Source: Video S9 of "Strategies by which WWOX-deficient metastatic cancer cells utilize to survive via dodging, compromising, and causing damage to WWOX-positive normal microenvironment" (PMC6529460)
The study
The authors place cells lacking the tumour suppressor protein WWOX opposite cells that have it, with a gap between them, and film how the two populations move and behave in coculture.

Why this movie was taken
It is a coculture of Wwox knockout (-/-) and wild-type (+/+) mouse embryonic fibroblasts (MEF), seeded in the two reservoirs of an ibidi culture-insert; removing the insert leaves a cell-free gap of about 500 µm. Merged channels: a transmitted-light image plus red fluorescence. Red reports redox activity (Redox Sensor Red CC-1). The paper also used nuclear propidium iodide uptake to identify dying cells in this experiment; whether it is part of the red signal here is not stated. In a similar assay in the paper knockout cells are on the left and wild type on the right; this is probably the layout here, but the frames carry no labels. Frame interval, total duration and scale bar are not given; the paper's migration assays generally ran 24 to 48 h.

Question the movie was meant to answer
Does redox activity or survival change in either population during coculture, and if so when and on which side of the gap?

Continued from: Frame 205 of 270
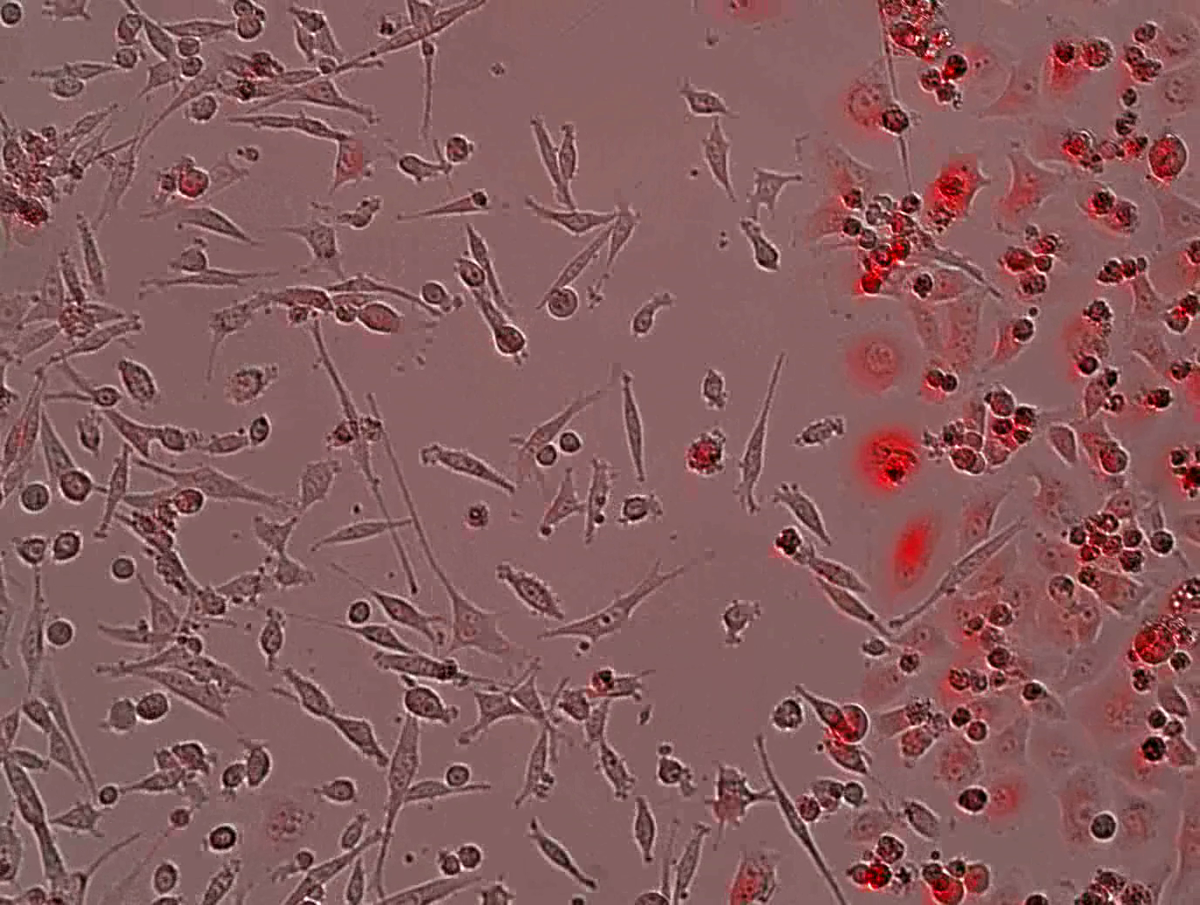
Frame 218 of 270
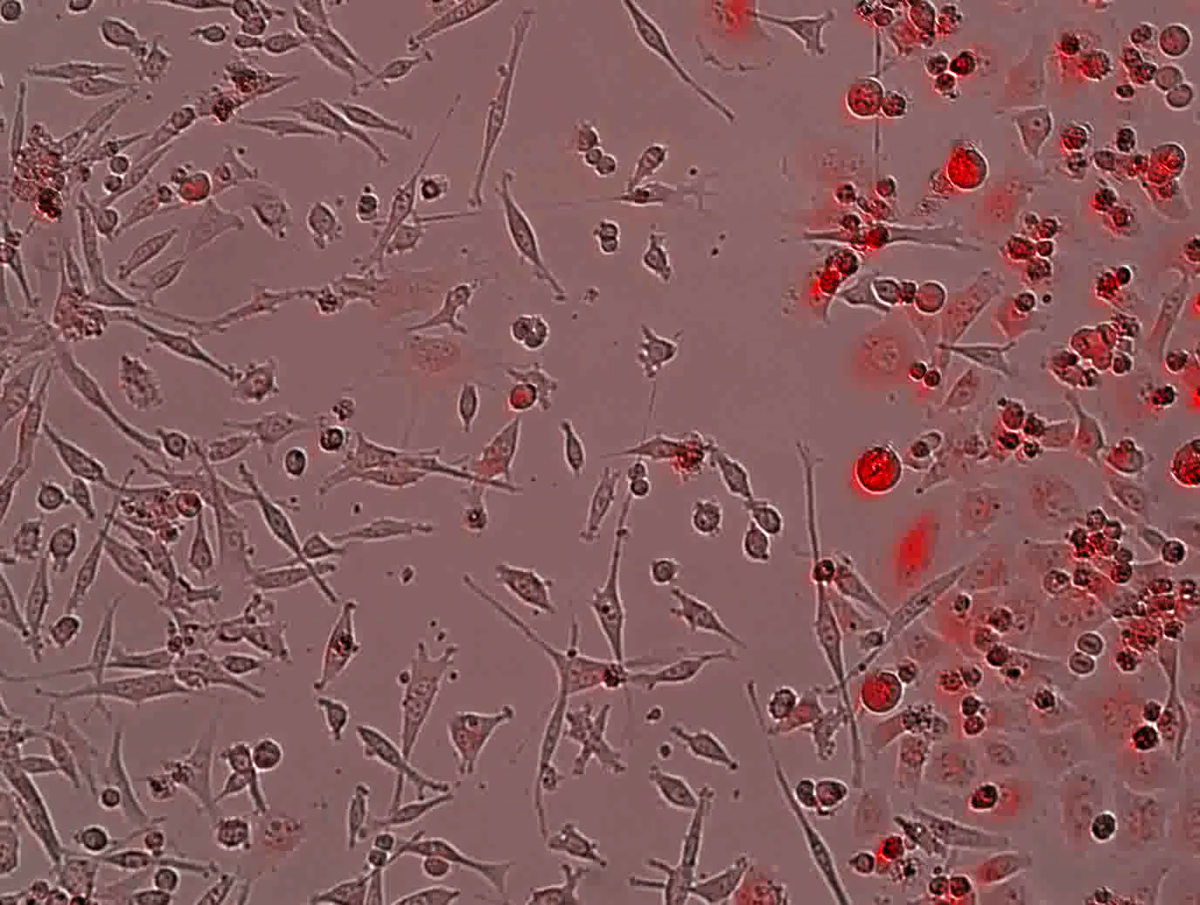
Rounding now reaches one of the two brightest wild-type edge cells, ending its long persistence as a spread cell. It contracts within a single frame, near 212, into a smooth, strongly labelled sphere and stays undivided. Its diffuse signal becomes compact, so dye concentration can explain much of the brightening; mitotic entry or adhesion failure remain possible. The other brightest cell stays spread. Two more labelled cells near the front also round and stay intact. One deeper in the layer rounds, develops a sharp straight band across its middle about nine frames later, and at once separates into three or more smooth lobes. The band suggests chromosomes lined up for division, so this looks more like an uneven division than apoptosis, with the fate of the products open. Elsewhere a strongly labelled cell, round for many frames, breaks into blebbed, granular pieces and does not recover, fitting death.

The faintly labelled ovoid cell on the knockout side probably flattened again, becoming broad and dimmer, so its brightening was reversible. Knockout migrants stay motile and mostly dim. One dim spindle, probably knockout, stretches across a labelled, granular cluster without gaining obvious signal, suggesting that contact with such material does not quickly oxidise or kill it.

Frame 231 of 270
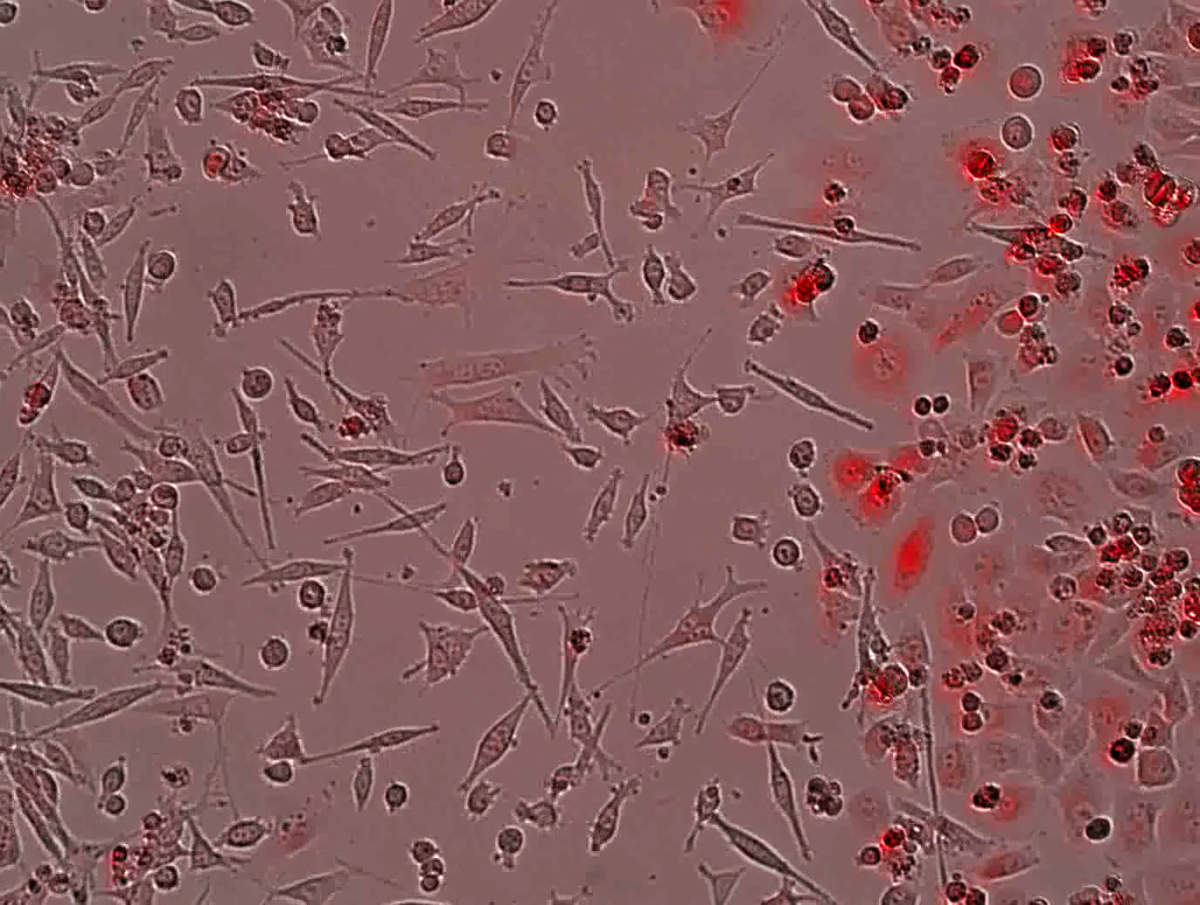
At least two rounded wild-type cells now prove to have been dividing. The formerly long-spread, strongly labelled edge cell stays round for about a dozen frames, blebs vigorously near frame 225, resolves into about three smooth bodies within a frame, and these flatten into spread, labelled cells within five more. This fits division, perhaps into three through a multipolar spindle. A dark, granular body on one product resembles the material that lay over the cell before it rounded, so it may be attached remains. Nearby, a weakly labelled cell rounds and splits into two equal bodies within several frames. Brief blebbing can accompany cytokinesis, so blebs alone do not identify apoptosis here.

Higher along the front, a strongly labelled round cell becomes lobed near 224, and part of it begins to flatten. By contrast, a labelled round cell at the front turns irregular and granular within two frames, near 221, and does not re-spread, fitting death. The other brightest edge cell stays spread.

Dim, probable knockout migrants keep wandering through the gap. A very long spindle lying along the front shortens sharply, probably by releasing its end adhesions, while broad, faintly labelled gap cells spread and elongate.

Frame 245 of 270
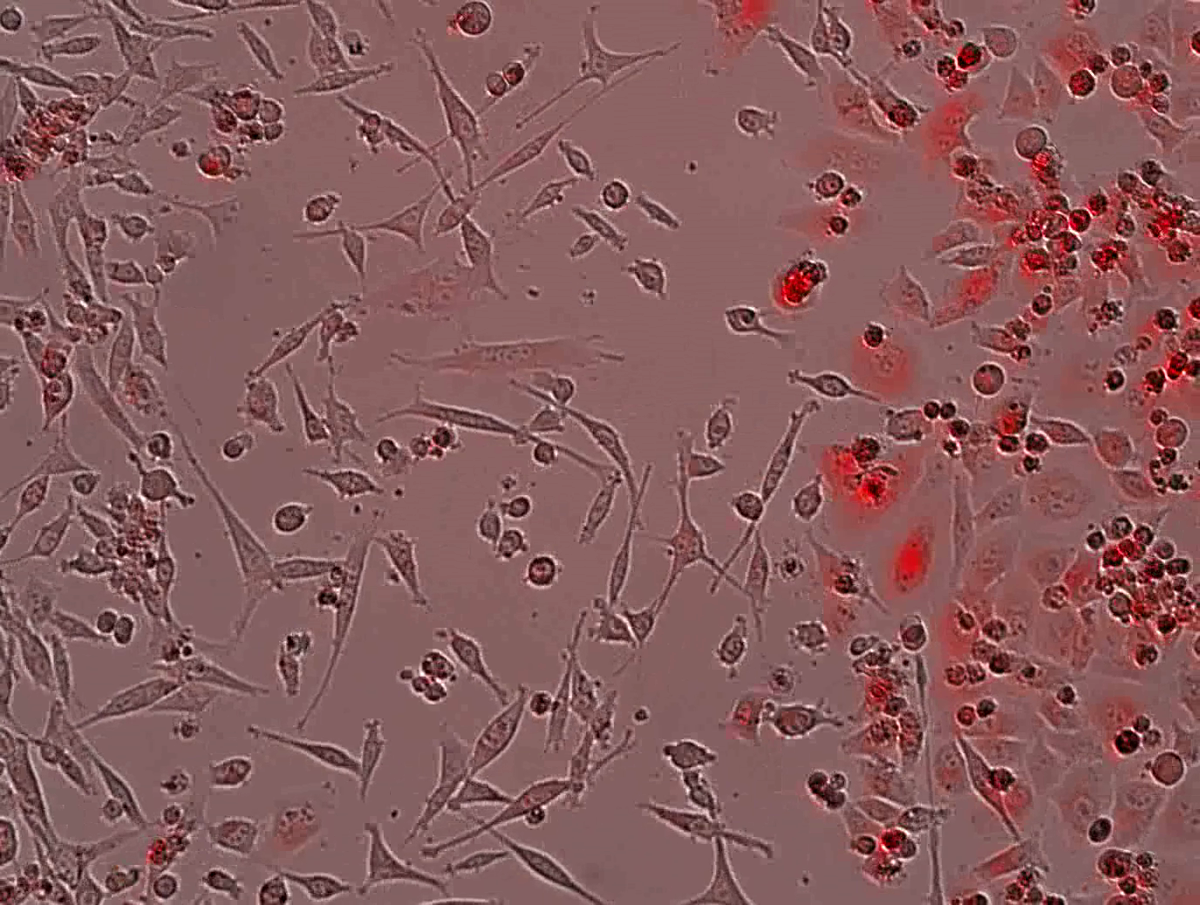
The system is still sorting rounded wild-type cells into survivors and casualties. The weakly labelled equal pair behind the front flattens into two slender cells within a few frames, confirming viable division. Products of the formerly brightest edge cell also stay spread and labelled, supporting division, with dark, granular material still lying on one of them. The lobed cell higher along the front likewise leaves a broad, flat, labelled cell with a dark body beside it. In contrast, a large, strongly labelled round cell with straight bands across it, deeper in the layer, becomes lobed and then breaks into small granular bodies, fitting death after stalled mitosis. A spread, weakly labelled neighbour near the front rounds smoothly, fate open. The other brightest edge cell stays spread.

In the gap, a dim migrant, probably knockout, crosses to the wild-type edge with a labelled, granular, dying-looking cluster beside it, which ends up against a labelled edge cell. Adhesion probably tows this material; engulfment is not evident. The migrant stays dim, so contact with oxidised material does not quickly label it, and labelled remains need not mark where a cell died.

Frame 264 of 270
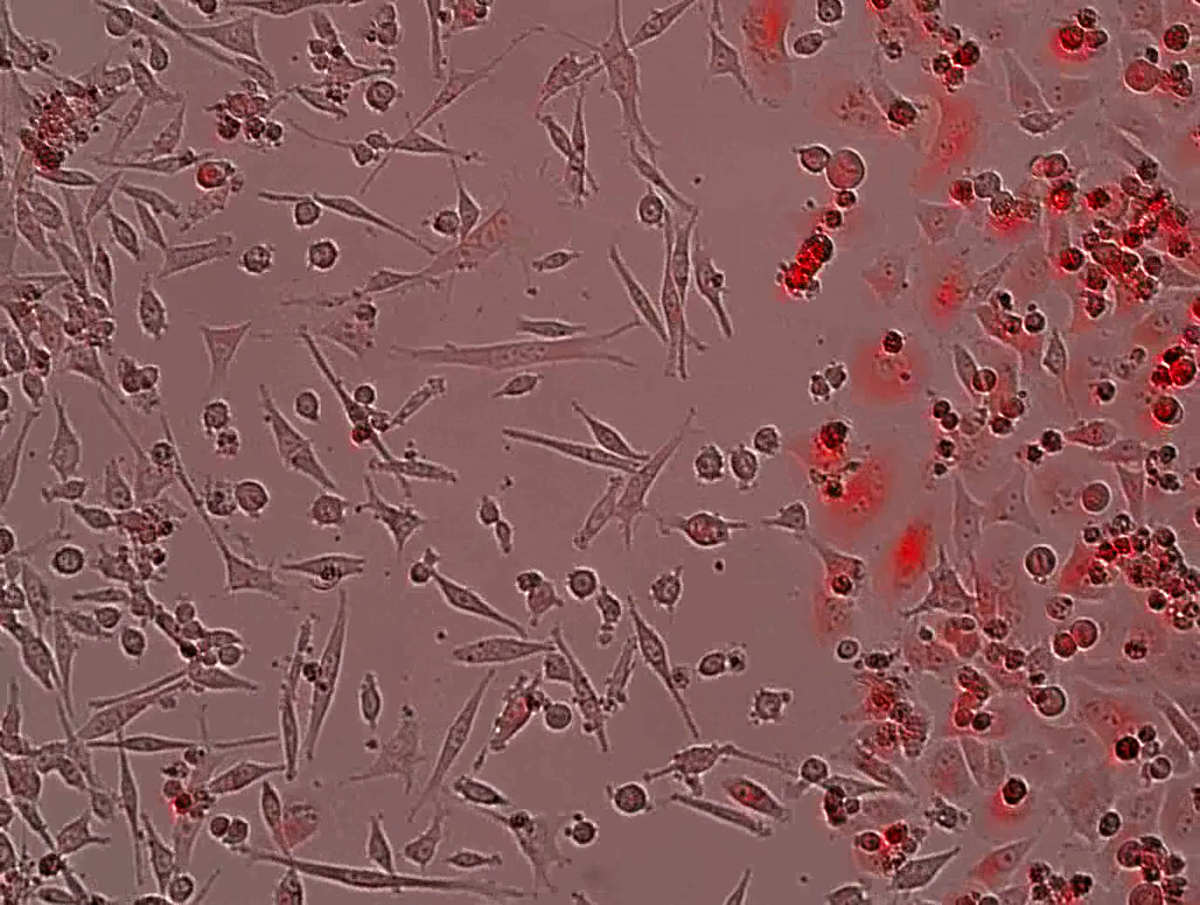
Rounded wild-type cells still divide or stall, so survival in this layer remains mixed. One weakly labelled cell rounds, splits into two within about three frames, and its daughters flatten side by side. Two neighbours round at about the same time but stay undivided for more than ten frames, one with a central band, consistent with delayed mitosis. In the gap next to the front, the strongly labelled granular body stretches into a string of fragments, fitting continued breakup of a dying cell.

A dim migrant, probably knockout, touches dark remains on the labelled edge cells from about frame 253 to 260, lets go, shortens, rounds smoothly and splits into two similar bodies by 264. Its withdrawal was therefore probably preparation for mitosis rather than repulsion, and contact with oxidised cells did not stop it dividing. As it leaves, the dark bodies shift off one of the labelled cells, uncovering a spread, intact cell, so they were probably attached remains. The other brightest cell stays spread, and most knockout migrants remain dim.

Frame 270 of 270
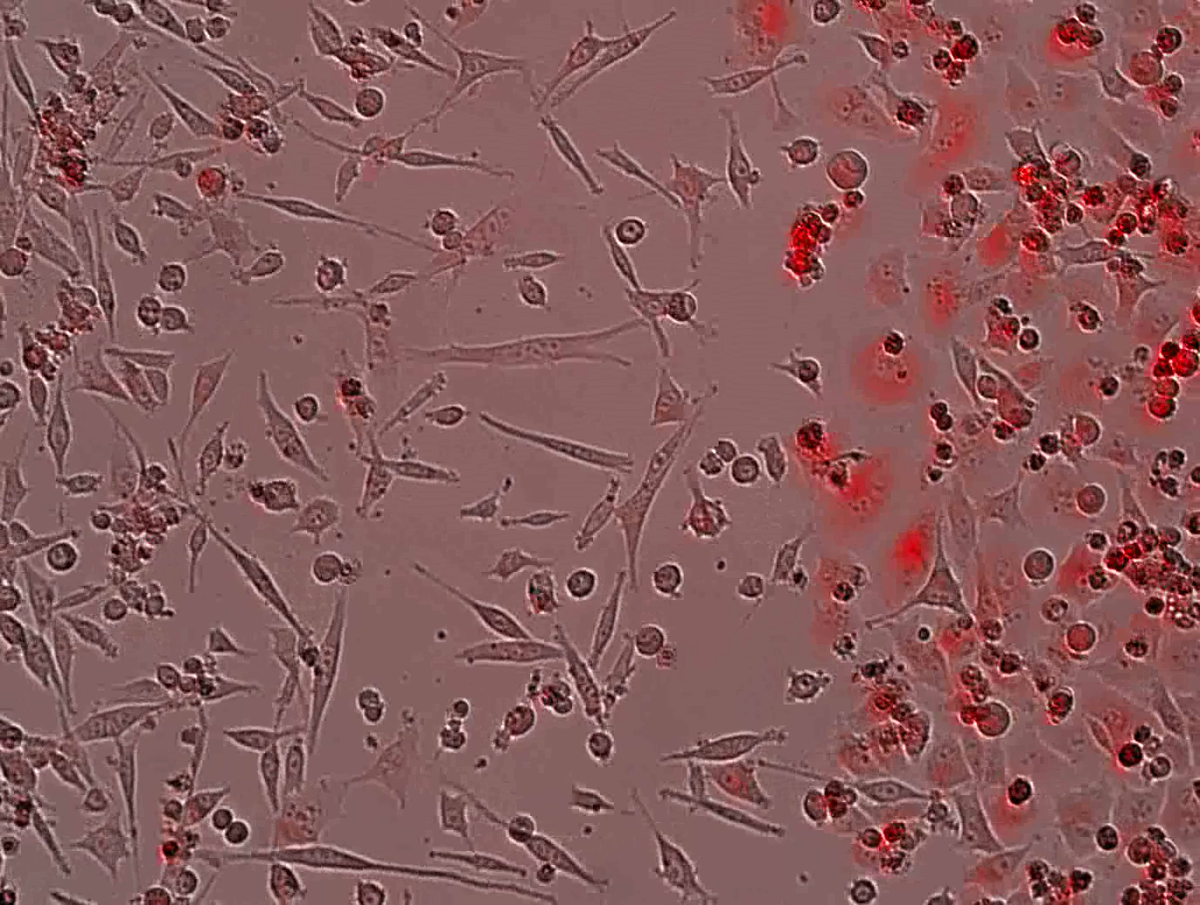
The final frames show no new coordinated response: the wild-type layer stays oxidised with mixed survival, while dim knockout migrants keep reshaping in a gap that is still open. One of the two probable daughters near the front draws out fine processes and becomes star-shaped, so at least that one is a living cell re-spreading after division; its partner's fate is unclear. The migrants' loose bundle of spindles also disperses.

In the wild-type layer, a spread, weakly labelled cell contracts within about a frame, its outline turns briefly irregular and its signal compacts, with division or death both possible. Two rounded neighbours remain undivided, consistent with stalled mitosis or failing adhesion. The brightest edge cells stay spread, without obvious injury.

Across the movie, oxidation rose early on the probable wild-type side, before contact, and kept rising more slowly; death there was scattered and staggered. Knockout cells mostly stayed dim and motile, though some died. In the same study's wild-type against wild-type movie, signal levels off early or falls and both fronts advance as sheets. This favours an effect of the knockout cells, but one unmatched control cannot prove it.

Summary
Two fibroblast populations share medium across a gap; without labels, I take the sparse side as knockout and the dense side as wild type. By frame 26 the wild-type cells had oxidised far more redox dye, while most knockout cells stayed dim and began leaving their edge as separate spindles. A knockout leader touched the wild-type front by about frame 65 and sat among its cells by about 74; contacts were frequent by 108. Contacting and invading knockout cells mostly remained dim.

Knockout cells filled much of the gap by crawling and by dividing there, with a probable division near 96 and clear ones from 149. Cells covered about two fifths of the gap at 165 and over half at the end. The wild-type front advanced little, though some labelled cells migrated or divided. Scattered wild-type death ran from about frame 12 to the end. Many wild-type cells also rounded, then either divided, sometimes after a dozen frames or more and into about three bodies, or fragmented.

One of the two brightest edge cells rounded near 212, divided near 225 and left spread, labelled products; the other stayed spread throughout. By 205 to 270, labelled clumps had also appeared among knockout cells.

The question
Yes for redox, partly for survival. Redox signal rises early and mainly on the probable wild-type side. In the red-only version of this movie, the brightest tenth of that side, measured above the empty gap, rises about fourfold from frame 2 to 26, and to nearly seven times its starting level by the end. The bulk of the knockout side does not rise, although its brightest spots do late on. The rise precedes contact. The same study's wild-type against wild-type movie argues for a coculture effect: one side starts bright and fades, the other gains signal for about a dozen frames and then changes little, and both fronts advance as sheets. Its display scale may not match, and its first frames suggest that dye loading explains part of the early rise. A later paper from this line of work reports more than a fivefold rise in such cocultures, and non-specific uptake at time zero (PMC8211909). Wild-type MEFs also make more reactive oxygen and die more than knockout MEFs when simply starved of serum (PMC12897155), so an intrinsic difference remains possible.

Wild-type death resembling apoptosis is visible at about 12, 42, 65, 72, 88, 122, 135, 207 and 221, with no single onset, and unhealthy-looking cells were present at the start. Knockout cells also die, as at 148 and 165, so their protection is only relative. Knockout-only cultures, genotype labels and a separate death channel are missing, so neither the cause nor the death rate can be fixed from this movie.

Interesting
1. Redox signal and fate are only loosely linked. Labelled cells divide (95 to 108, 183, 199, 225), including the brightest one, whereas some dim cells die (65, 165). Oxidation may mark a tolerated metabolic state. I am fairly confident of the uncoupling; rounding also concentrates dye. Test it by tracking single cells with a ratiometric redox reporter and a caspase reporter.

2. Wild-type cells often stay round for ten to twenty frames, some with a straight band, and then either split, often into about three bodies that can flatten (87, 183, 225), or burst and do not recover (179, 207, 221). Delayed, sometimes multipolar mitosis would explain both; in drug-arrested cells, survival and death pathways compete in the same way (PMC3006339). Stress or illumination could be the trigger. Confidence is moderate, since lost adhesion fits some cells. Test it with a histone reporter, an inhibitor of the mitotic checkpoint, and unilluminated controls.

3. Labelled granular clumps accumulate late among knockout cells (205, 270). Knockout cells may oxidise and die when crowded, or migrants may gather remains, as one seemed to tow debris at 245. I am confident of the clumps but not their origin. Test it by tagging each population with a stable nuclear marker and adding an engulfment reporter.

